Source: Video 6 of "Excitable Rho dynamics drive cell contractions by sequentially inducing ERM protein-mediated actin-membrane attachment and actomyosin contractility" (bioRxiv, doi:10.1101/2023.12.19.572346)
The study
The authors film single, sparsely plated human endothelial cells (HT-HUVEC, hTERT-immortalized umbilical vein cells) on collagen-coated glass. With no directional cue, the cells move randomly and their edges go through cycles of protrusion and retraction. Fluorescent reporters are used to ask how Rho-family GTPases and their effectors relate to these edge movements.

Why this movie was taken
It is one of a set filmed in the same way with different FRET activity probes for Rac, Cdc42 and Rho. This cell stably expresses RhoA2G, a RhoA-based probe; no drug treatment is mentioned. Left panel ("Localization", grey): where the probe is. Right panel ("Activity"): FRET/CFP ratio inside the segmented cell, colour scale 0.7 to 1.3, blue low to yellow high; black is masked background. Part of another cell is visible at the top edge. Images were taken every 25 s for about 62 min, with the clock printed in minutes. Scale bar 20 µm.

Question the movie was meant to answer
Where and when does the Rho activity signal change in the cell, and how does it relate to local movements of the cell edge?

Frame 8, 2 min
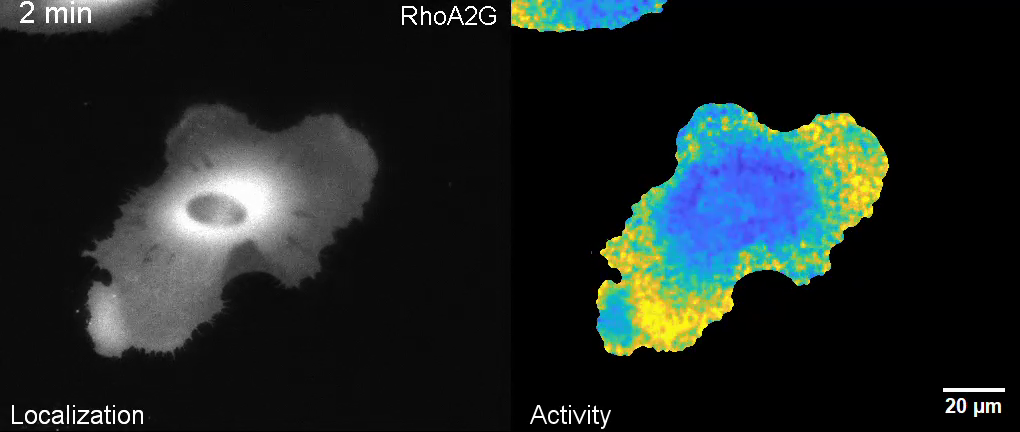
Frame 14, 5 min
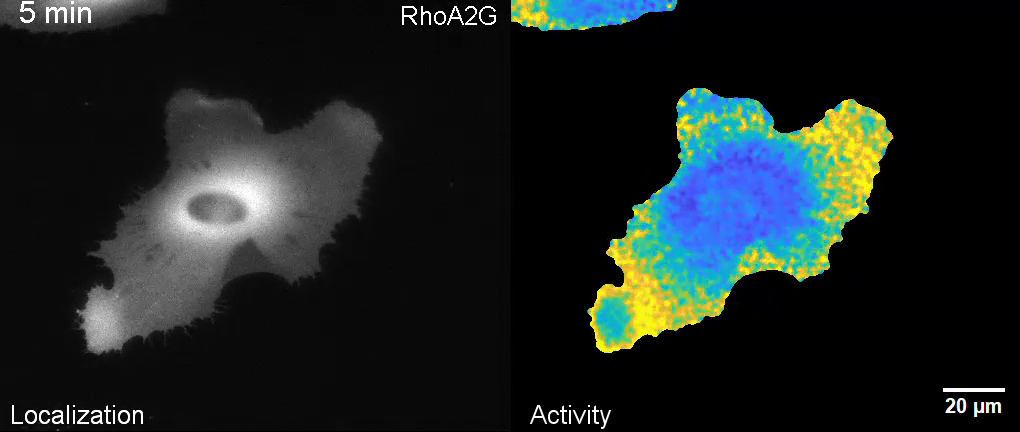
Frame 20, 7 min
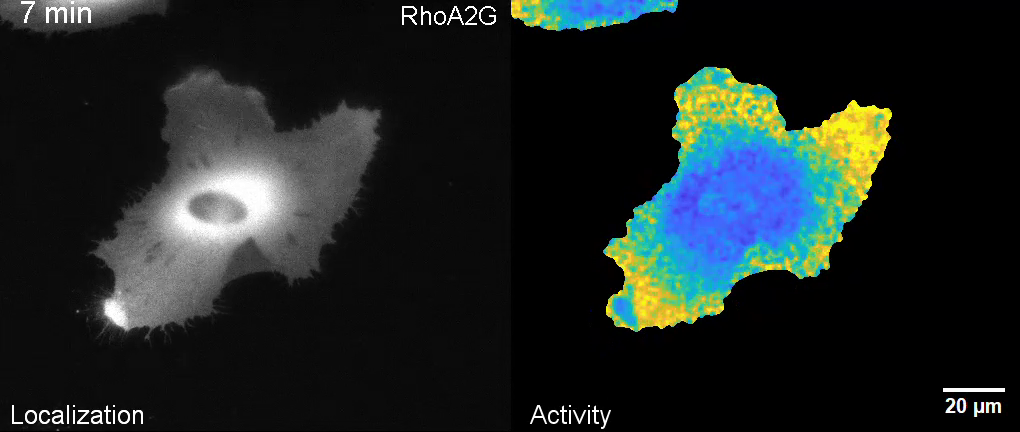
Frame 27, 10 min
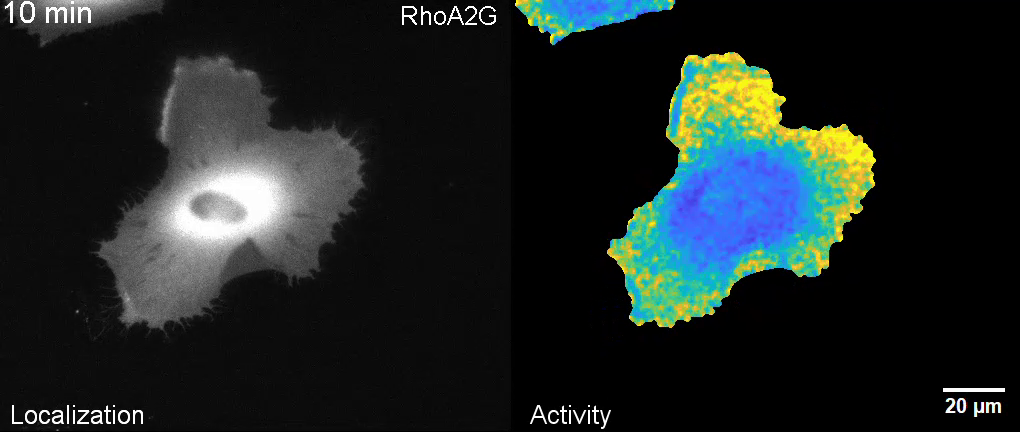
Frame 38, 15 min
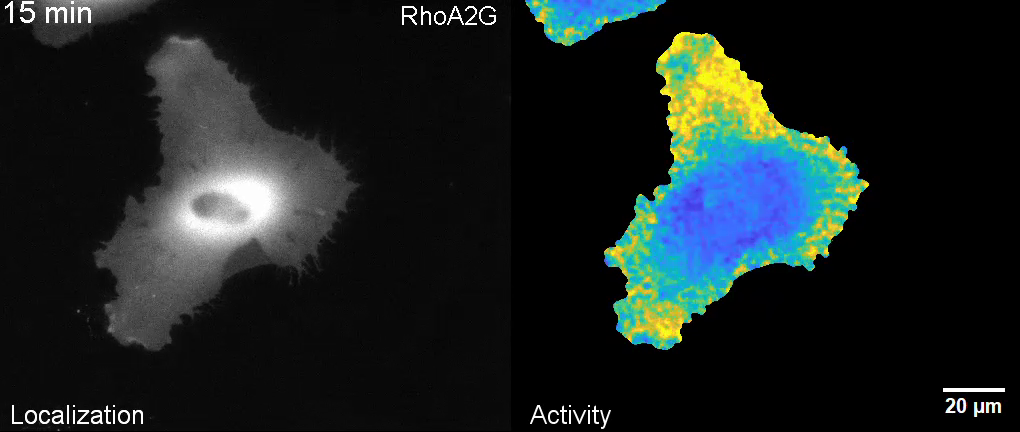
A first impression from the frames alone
The dominant protrusion-then-RhoA zone may travel around the cell in one direction, about once in 50 min. Seen: strong RhoA activity followed by retraction appears in turn in the broad lobe (about 2-9 min), the lobe nearest the neighbour (8-21 min), the flank beside the nucleus (20-26 min), the long arm (28-34 min), the concave margin (40-47 min) and the former finger (49-54 min). This is the same sense of rotation throughout, and protrusion tends to sit one sector ahead. Within the lobe nearest the neighbour, the side toward the broad lobe is more active and draws in, while the opposite corner has a low-ratio rim and pushes out (10-18 min), which suits sideways travel. Exceptions: the long arm is already active at 2-6 min, the flank bud and broad lobe are both active at 35-40 min, and the outer shoulder at 51-55 min. Known: lateral actin and protrusion waves occur in other cell types. Inference: neighbouring edge segments may pass the cycle on, instead of cycling independently as the notes assume.

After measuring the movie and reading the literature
Half-turn Rho wave, not steady rotation
In one endothelial cell a zone of high Rho signal, followed by edge retraction, swept once about half-way round the margin in 25 minutes and then gave way to local cycles with no consistent direction; the authors already plot this cell and report such a wave in another cell.

The reader proposed that the zone of protrusion followed by RhoA activity travels round this cell in one direction, about once in 50 minutes. The test that claim needs came out against it. After 27 minutes the ratio has no direction, and correlation between sectors 60-90 degrees apart collapses. Of 14 retraction patches, 2 slope counter-clockwise and 4 clockwise. The dominant angle makes one net turn, but 18% of direction-free surrogates do as much. A second RhoA2G cell, or a perturbation, could not be examined.

What remains is one event in one cell. Between about 3 and 27 minutes, high Rho signal moves from the upper-right lobe, through the lobe nearest the neighbour, to the left flank. Ratio peaks shift by about 6.4 degrees per minute, and peak retraction follows the same path, from 30 degrees at 10 minutes to 180 degrees at 25 minutes. The retraction is a single connected patch over about 140 degrees. The ratio favours counter-clockwise travel (D 0.45-0.51, p 0.02-0.05 on the stricter nulls). It is not removed by band depth, origin or correction for the probe's known localisation bias.

The support is moderate. Corrected for having chosen the time window, ratio p values are 0.003-0.073; edge velocity shows no significant direction in any version (p 0.11-0.59), and the connected patch is matched by 5.7% of surrogates. Protrusion moves in three lobe-sized steps. Chance ordering of three lobes therefore keeps about one third of the probability. The same shuffled-sector test is only marginal (p about 0.06) on the authors' own wave example, so it is a weak test as well as a strict one.

Among five other cells, Video 2 (Rac) travels counter-clockwise, Video 9 and, weakly, Video 4 (RhoB sensor) clockwise, and two show no direction. There is no shared sense.

The paper plots a cell matching this one in Fig. 2e; the diagonal is visible but not discussed. It names a propagating wave of Rho activity and retraction in another cell, Fig. 3j and Video 9. Contracting edge regions that travel round fibroblasts and later lose coherence were described in PMC2581916, with much faster cycles.

I conclude that one half-turn wave is probable, that sustained rotation is not supported, and that coupling between neighbouring edge segments is untested here. Direction statistics over the authors' 30-40 cells per probe would settle it.

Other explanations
1. Chance order of about three independent lobes. FOR: stepwise protrusion, non-significant velocity direction, connected patch p=0.057, scan-corrected ratio p up to 0.073. AGAINST: ratio and retraction run continuously between lobes; the shuffled-sector test is also only marginal (p about 0.06) for the authors' own wave, so it has low power. About 0.32.
2. Sustained one-way rotation, one turn in about 50 min (the reader's claim). FOR: net +1.01 turn. AGAINST: p=0.18, no direction after 27 min, CW patches. About 0.05.
3. RhoA2G thickness or localisation bias. FOR: strongest of the three probes. AGAINST: survives regression on brightness and depth; edge retraction, which does not use the ratio, has the same ordering of peaks. About 0.03 as sole cause; may inflate amplitude.
4. Guidance by the neighbouring cell: untestable with one cell; not given a separate probability.

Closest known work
Nearest: PMC2581916 (passages read). In spreading fibroblasts, periodic-contraction regions move laterally at 0.38 um/s, in some cases around the entire circumference, and lose coherence with time. Same: lateral travel, then loss of coherence. Differs: seconds-scale cycles, faster, no Rho reporter. 
PMC11378911 (published version of this study, passages read): propagating Rho and retraction wave, Fig. 3J; no handedness.
PMC7380942 (passages read): RhoA-Rac1 waves along a polarised cell, front to rear.
PMC10724141 (passages read): protrusion then Rho and retraction; nothing on lateral travel in those passages.
PMC8942371 (abstract only): RhoA before retraction. PMC7929972 (abstract only): GTPase models with spiral waves. Dobereiner 2006, lateral membrane waves: cited in a check, not opened.
Left as new: only that this RhoA2G cell, plotted but not discussed, probably shows one half-turn wave.

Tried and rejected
Repeated or spliced frames: none apparent. Coordinate, origin, band depth and brightness bias do not explain the arc. Rejected: one-turn winding as significant; ordered succession of retractions; direction in edge velocity. Scan-corrected surrogates weaken the case and are reported. Arc-length fit over too many windows failed, restricted fit given with that caveat. The Video 9 ratio picture had a plotting error (mean subtracted twice); its index is unaffected. Limits: ratio read back from compressed colour clipped at 0.7-1.3; one event; one display cell per movie; Allard and Mogilner review not openable.

